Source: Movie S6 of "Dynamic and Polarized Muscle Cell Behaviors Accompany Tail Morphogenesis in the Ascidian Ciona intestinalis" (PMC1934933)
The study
The authors introduce fluorescent reporter plasmids into one-cell Ciona embryos by electroporation, film living embryos by confocal microscopy while the tail forms, and measure muscle cells in wild type embryos and in embryos with perturbed muscle development.

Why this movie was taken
It is the wild type case for measuring the geometry of individual muscle cells between the early and late tailbud stages. Green is GPI-GFP, a plasma membrane marker driven by the muscle promoter sna, used to outline muscle cells; grey appears to be the transmitted-light image of the embryo. The matching figure embryo also carried sna>H2B-RFP (nuclei), but no red is evident in the two frames checked. Single view; 28 frames, with a printed clock (h:min:s) running from 0 to about 1 h 4.5 min, so on average about 2.4 min apart. No scale bar in the frames.

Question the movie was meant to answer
What happens to the shape and arrangement of individual muscle cells over this period, if anything?

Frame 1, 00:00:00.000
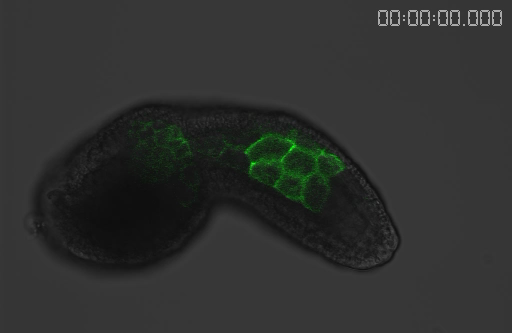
The larval tail of Ciona is a simple motor: from other work, a central notochord of 40 cells is flanked on each side by 18 mononucleate muscle cells, 14 primary cells in three rows followed by four secondary cells near the tail tip (PMC8688927). Epidermis encloses them, with the nerve cord dorsal and an endodermal strand ventral. The muscle cells stop dividing early and do not fuse, so the muscle band can lengthen with the tail only if its cells change shape, rearrange, or both. Notochord intercalation and elongation are known to drive much of tail extension; the question here is what each muscle cell does meanwhile, whether actively or by being stretched.

The embryo is at an early tailbud stage, with a rounded trunk and a short, thick, ventrally curved tail. In one flank, GPI-GFP outlines about six muscle cells packed into a continuous sheet. Most are compact polygons, little longer than wide; the anterior dorsal cell is already somewhat stretched along the tail, and the posterior ventral cell is taller than long. They meet in staggered fashion, at mostly three-way junctions, in two or more rows. Weak outlines ahead of the sheet suggest more muscle there with less reporter, as expected from mosaically inherited plasmid. The abrupt end toward the tail tip may instead be the end of the primary muscle: a companion recording of apparently this embryo shows sna>H2B-RFP nuclei ahead of the sheet and near the tail tip, but none just behind it. Weaker trunk signal probably marks mesenchyme or other non-muscle cells. No direction of change can be read yet.

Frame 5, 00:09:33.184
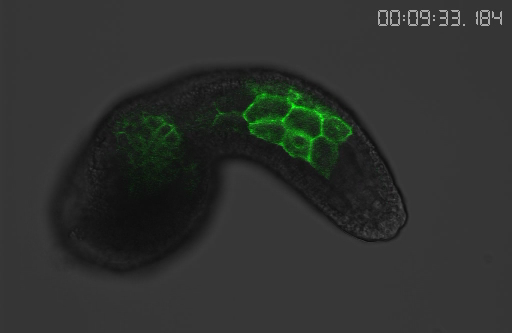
The tail is extending and narrowing, and so far the muscle sheet follows without trading places. The same six GPI-GFP-outlined cells keep their neighbours and their staggered rows, and none divides or slips between two others. The labelled patch has lengthened only slightly, by perhaps a tenth along the tail. The anterior ventral cell now looks a little longer and flatter, while the posterior ventral cell remains taller than long. The early lengthening therefore seems to come from modest stretching of individual cells rather than intercalation, but whether the muscle generates that force or yields to the extending notochord cannot be told here.

The membranes appear sharper and brighter, which could reflect accumulating reporter or, since the embryo also tilts, a better focal plane; the tilt also makes small shape changes provisional. A ring inside the middle ventral cell is probably GPI-GFP in internal membranes, perhaps around the nucleus. Fainter outlines dorsal to the sheet suggest a further muscle row there.

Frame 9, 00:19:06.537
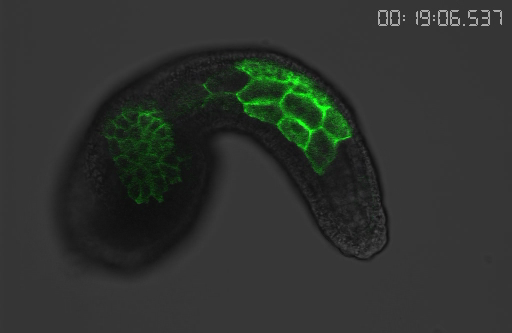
The muscle cells keep drawing out along the lengthening, increasingly curved tail without changing neighbours. All six GPI-GFP-outlined cells hold their staggered contacts, and none divides. The anterior and middle dorsal cells are now longer, the middle ventral cell has lengthened at least as much and slimmed, and the labelled patch has gained roughly another tenth in length, gradually. The posterior ventral cell still looks compact, but it too gains about a tenth along the tail; it began taller than long, so the same stretch makes it stouter rather than slender. This still favours shape change over intercalation; the junctions probably hold while each cell stretches or actively extends, but the movie cannot separate the two.

The dorsal row suspected earlier now forms a bright strip beside the sheet, supporting a third muscle row. In front, a faintly outlined cell with a dark interior meets the bright patch, fitting mosaic expression within continuous muscle. The trunk signal resolves into many small, closely packed cells, consistent with mesenchyme. These regions sharpened as the embryo shifted, so focus probably contributes as much as new reporter, and part of the apparent lengthening may also be tilt.

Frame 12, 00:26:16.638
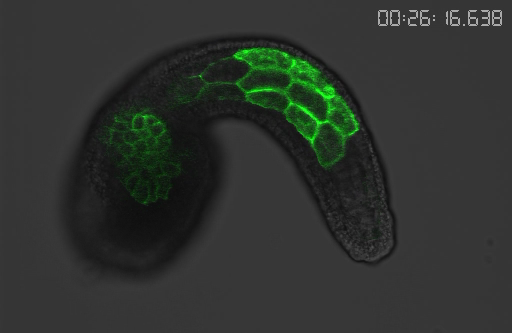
The flank muscle keeps lengthening at an undiminished pace as an intact sheet, its cells stretching without exchanging neighbours. Every GPI-GFP-outlined cell keeps its contacts and none divides, while the bright patch gains about a tenth in length in 7 minutes, as much as in the longer intervals before. The gain is shared: the middle-row and ventral cells each lengthen by roughly 5–15%, and the weakly labelled cell just ahead of the patch by about a tenth. The posterior ventral cell shares in it too and is now about as long as wide, so its stout look reflects its crosswise starting shape rather than a failure to stretch. No region clearly leads.

The dorsal strip now resolves into separate elongated cells, confirming a third row and matching the three rows of primary muscle known from other work (PMC8688927). The anterior and middle cells I called dorsal therefore lie in the middle row, while the posteriormost dorsal cell, which also looks longer, appears to end the dorsal row. Their tapered ends fit between neighbours in brick-like fashion, probably letting junctions stay closed as cells lengthen. Faint outlines continue toward the trunk, supporting continuous, mosaically labelled muscle, although better focus helps reveal them.

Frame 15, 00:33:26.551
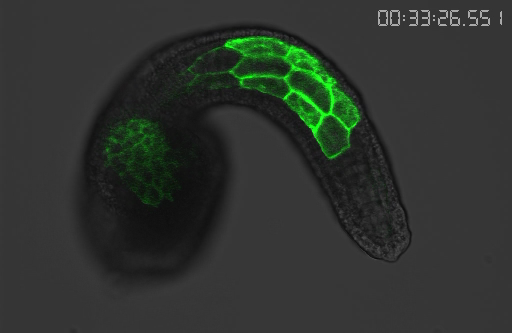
The muscle cells keep lengthening with the tail while holding their places. The GPI-GFP patch gains perhaps another tenth in length, gradually, and the two strongly outlined middle-row cells and the anterior and middle ventral cells each draw out by a similar 10–15%. The weakly labelled anterior cell stretches about as much, rather than further. The posterior ventral cell gains least here, perhaps 5%, so the stretch is not perfectly even.

Every cell keeps its contacts and none divides. The short contact between the posterior middle-row cell and the posterior ventral cell has narrowed since the start to roughly half its width, as the middle-row cell tapers. Intercalation would also begin with a shrinking contact, so the narrowing alone does not exclude it; what counts is that the contact persists and no new one forms between the cells on either side.

The tail beyond the labelled muscle also lengthens, at least as much as the patch. Faint cross-bands there probably mark stacked notochord cells, consistent with axial extension accompanying muscle stretching, though this does not show which tissue drives it. The trunk cells now appear as a finer, denser mesh, probably because the embryo tilted into another optical plane, so small length gains remain provisional.

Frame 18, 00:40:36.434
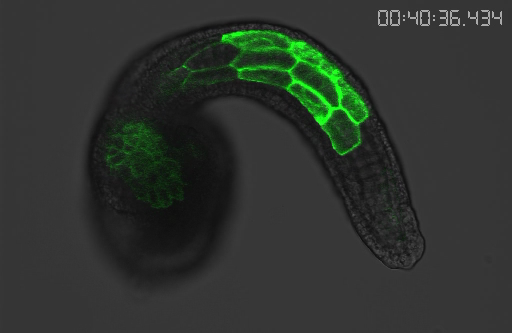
The flank muscle is lengthening and narrowing as a fixed mosaic: its cells thin as they draw out along the tail, while none divides or trades neighbours. The anterior middle-row cell is nearly a tenth longer and shallower, and the anterior ventral cell has lengthened by about a tenth and thinned to a strap. Such paired lengthening and thinning suggests reshaping at roughly constant volume, though cell depth is not visible and tilt may exaggerate the narrowing.

The posterior cells take part equally. The posterior middle-row cell and the middle ventral cell each lengthen by about a tenth, and so does the posterior ventral cell, which is now visibly longer than wide. It still looks stouter than its neighbours because it started taller than long, not because it has stopped stretching. The weakly labelled cell ahead of the patch changes little.

The short contact between the posterior middle-row and posterior ventral cells persists, with no clear change in width, which further weakens intercalation here. The tail beyond the patch again lengthens by about a tenth, and clearer cross-bands there support stacked notochord cells. The muscle may be stretched by that axial growth, actively elongate, or both.

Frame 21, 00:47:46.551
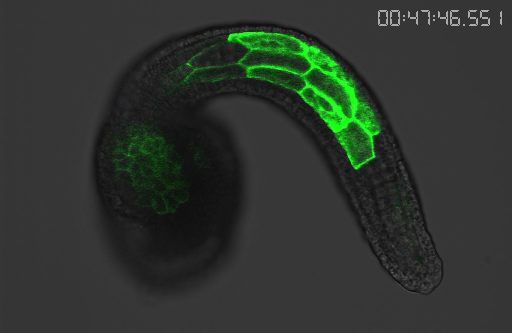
The muscle sheet goes on stretching along the tail at an even pace, gaining about a tenth in length over these 7 minutes. Front and rear both contribute: the anterior middle-row cell, the anterior ventral cell and the middle ventral cell each lengthen by roughly a tenth, the posterior middle-row and posterior ventral cells by slightly less, and the weakly labelled cell ahead by about 5%. The posterior middle-row cell becomes slimmer and more tapered, and the posterior ventral cell is drawn into a block clearly longer than wide. No front of elongation moving along the tail can be seen; the cells seem to stretch together, as parts of one sheet.

No cell divides and no new neighbour contact forms. The short contact below the posterior middle-row cell looks slightly narrower as that cell tapers, though bright adjoining membranes blur it, so its width is weak evidence either way.

The tail beyond the patch lengthens by nearly a tenth, so muscle and axis still extend together, with the driver unresolved. The clearer internal ring in the middle ventral cell probably marks internal membranes around the nucleus, since a companion recording of apparently this embryo places that cell's nucleus in the same spot.

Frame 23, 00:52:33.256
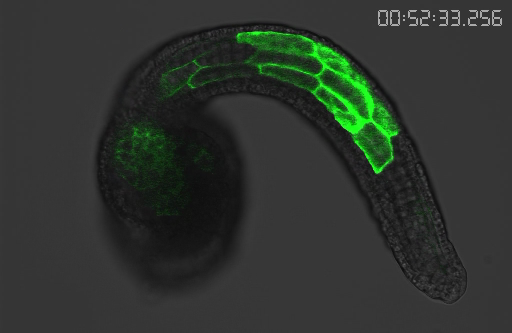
The muscle cells continue to reshape in place: the six strongly outlined cells keep their neighbours, none divides, and the GPI-GFP patch lengthens by about 5% more. The interval is shorter than the last, so this is close to the same pace, a little over 1% per minute. The gain is spread through the sheet: the posterior middle-row, middle ventral and posterior ventral cells each lengthen by perhaps 7%, the anterior middle-row cell by a similar amount, and the anterior ventral cell by less. The narrow tip of the posterior middle-row cell still touches the posterior ventral cell, so no exchange has completed there.

A weakly labelled ventral cell ahead of the patch also stretches by nearly a tenth, and another faint cell outline is now clearer toward the trunk. The patch moves away from the trunk, so the tail base is probably extending too, and the tail beyond the patch gains about 6%. Muscle and axis thus lengthen in step, within what these outlines can resolve.

The trunk mesh blurs and some faint muscle borders fade as the focal plane shifts, which does not indicate lost membrane or expression.

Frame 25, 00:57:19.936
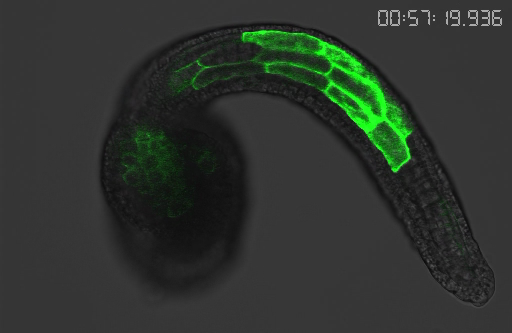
The muscle sheet is still being drawn out along the tail, and its cells keep their places: the GPI-GFP patch gains about 5% in length in under 5 minutes, the same pace of roughly 1% per minute as before. The anterior ventral cell lengthens by perhaps 5–7%, the posterior middle-row and middle ventral cells by about 5%, and the posterior ventral cell by a few percent while narrowing. The weakly labelled cell ahead barely changes. No part of the sheet clearly leads or lags.

The middle ventral cell slims, and its irregular ventral border gradually straightens, as expected if a cell is pulled taut or tightens its cortex, although a focal shift could contribute. Its internal ring, probably around the nucleus, is less distinct.

No cell divides or changes neighbours, and the tapered posterior middle-row cell still meets the posterior ventral cell. The tail beyond the patch also lengthens by about 5% and its curve opens slightly, so axis and labelled muscle keep pace. Faint streaks near the tip probably mark weakly labelled posterior muscle.

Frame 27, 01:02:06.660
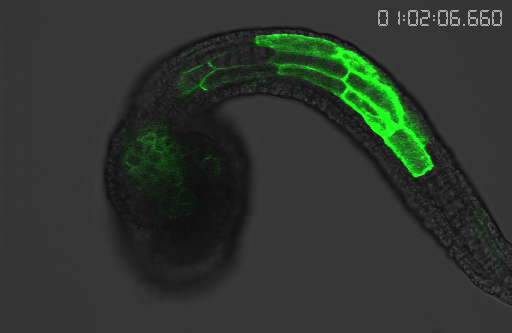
The muscle cells are still drawing out as an intact sheet, with the GPI-GFP patch gaining about 5% in length. The anterior ventral, middle ventral and posterior ventral cells and the weakly labelled cell ahead each lengthen by roughly 5–8%. The posterior middle-row cell changes less, but its tapered tip still meets the posterior ventral cell. No cell divides or swaps neighbours. The posterior ventral cell, once taller than long, is now a rectangle roughly twice as long as wide, aligned with the tail. It has swapped a crosswise long axis for a lengthwise one while keeping its neighbours, which supports cell shape change over intercalation.

The tail swings away from the trunk as its curve opens, and the patch moves farther from the tail base, so tissue in front probably keeps extending too. The tip leaves the field, so distal growth can no longer be measured. Alignment of cells with the axis fits stretching by the elongating notochord, but active muscle elongation would look the same; the perturbed embryos are needed to separate them. The posterior dorsal strip blurs, probably from refocusing.

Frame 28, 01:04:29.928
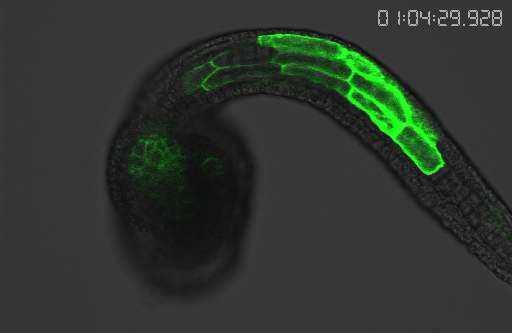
Over these 2.4 minutes the tail unbends further, carrying the sheet farther from the trunk, while the muscle cells lengthen only by about as much as the hour's pace predicts. The patch, followed along its curve, gains 2–4%, and the anterior ventral, posterior middle-row and posterior ventral cells each gain a few percent, close to what the blurred outlines can resolve. The short interval, rather than a halt in elongation, explains why the change looks small. Unbending probably reflects continued growth or stiffening of the axis, not muscle contraction, since no cell shortens clearly.

The GPI-GFP-outlined cells end with the neighbours they had at the start, and none has divided. The contact between the posterior middle-row and posterior ventral cells has narrowed to about half its starting width or less, as the middle-row cell tapered, but it was never replaced by a new one. Over the hour, compact polygons became long, axis-aligned cells, gradually and at a nearly steady pace of 1–1.5% per minute. In this flank, muscle therefore lengthens by cell reshaping without visible intercalation. Whether the cells elongate actively or are pulled remains open; perturbing muscle or notochord separately would test that.

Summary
From other work, the Ciona tail is built around a notochord flanked by two bands of post-mitotic, mononucleate muscle cells. Tail growth must therefore reshape or rearrange existing muscle. At 0 min, GPI-GFP outlines six flank cells, mostly compact polygons in staggered rows; the posterior ventral cell is even taller than long. By 26 min a third, dorsal row is resolved, and the labelled patch is about a third longer without visible neighbour exchange. By 40 min it is more than half again as long, the anterior ventral cell is a strap, and the posterior ventral cell has become longer than wide. By 64 min the patch is about twice its starting length, and the individual cells have lengthened about two- to two-and-a-half-fold, the posterior ventral cell included. The pace stays near 1–1.5% per minute throughout. From about 28 min the tail also unbends, while its muscle goes on lengthening. No labelled cell visibly divides. The tail beyond the patch extends at a similar or slightly higher rate, with cross-bands probably marking stacked notochord cells. Muscle thus lengthens with the axis as a coherent sheet, whether pulled, active or both. Mosaic labelling probably explains the patch's anterior edge; its posterior edge may be the end of the primary muscle.

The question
Individual muscle cells change from compact polygons to long, axis-aligned cells, while their staggered arrangement is kept. The movie answers this clearly for the well-labelled cells, but only partly for the whole muscle band. The 0, 26, 40, 57 and 64 min frames show it best: the anterior ventral cell becomes a strap, and the contact between the posterior middle-row and posterior ventral cells narrows to about half its width or less but is never replaced. The posteriormost dorsal cell blurs late here, but a companion recording of apparently this embryo still shows it beside the posterior ventral cell. Tilt makes early measurements approximate, and cell depth, volume, the other flank and the driving force are not shown.

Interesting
The posterior ventral cell starts taller than long and ends about twice as long as wide along the tail, so its long axis turns from crosswise to lengthwise without a change of neighbours. It looks like a laggard only because of that starting shape. This could reflect uniform axial strain across the sheet, or an active programme shared by all cells. I am confident of the reshaping, not of its cause. Three-dimensional tracking of muscle and notochord together would test whether strain is uniform, and cutting junctions by laser would report tension.

The muscle-driven reporter also outlines many small trunk cells, probably mesenchyme. The signal could reflect real promoter activity there or inherited reporter protein. I am confident of the signal, moderately of the identity. A mesenchyme marker and in situ detection of reporter transcripts would distinguish these.

The tail first bends more, until about 26 min, and then opens its curve, fastest in the last minutes, although muscle elongation shows no matching change of pace. This could mean the notochord is stiffening or that dorsal and ventral growth is becoming balanced. I am confident of the switch from bending to unbending, not of its cause. Localized notochord ablation, or filming isolated tails, would test whether the axis drives it.

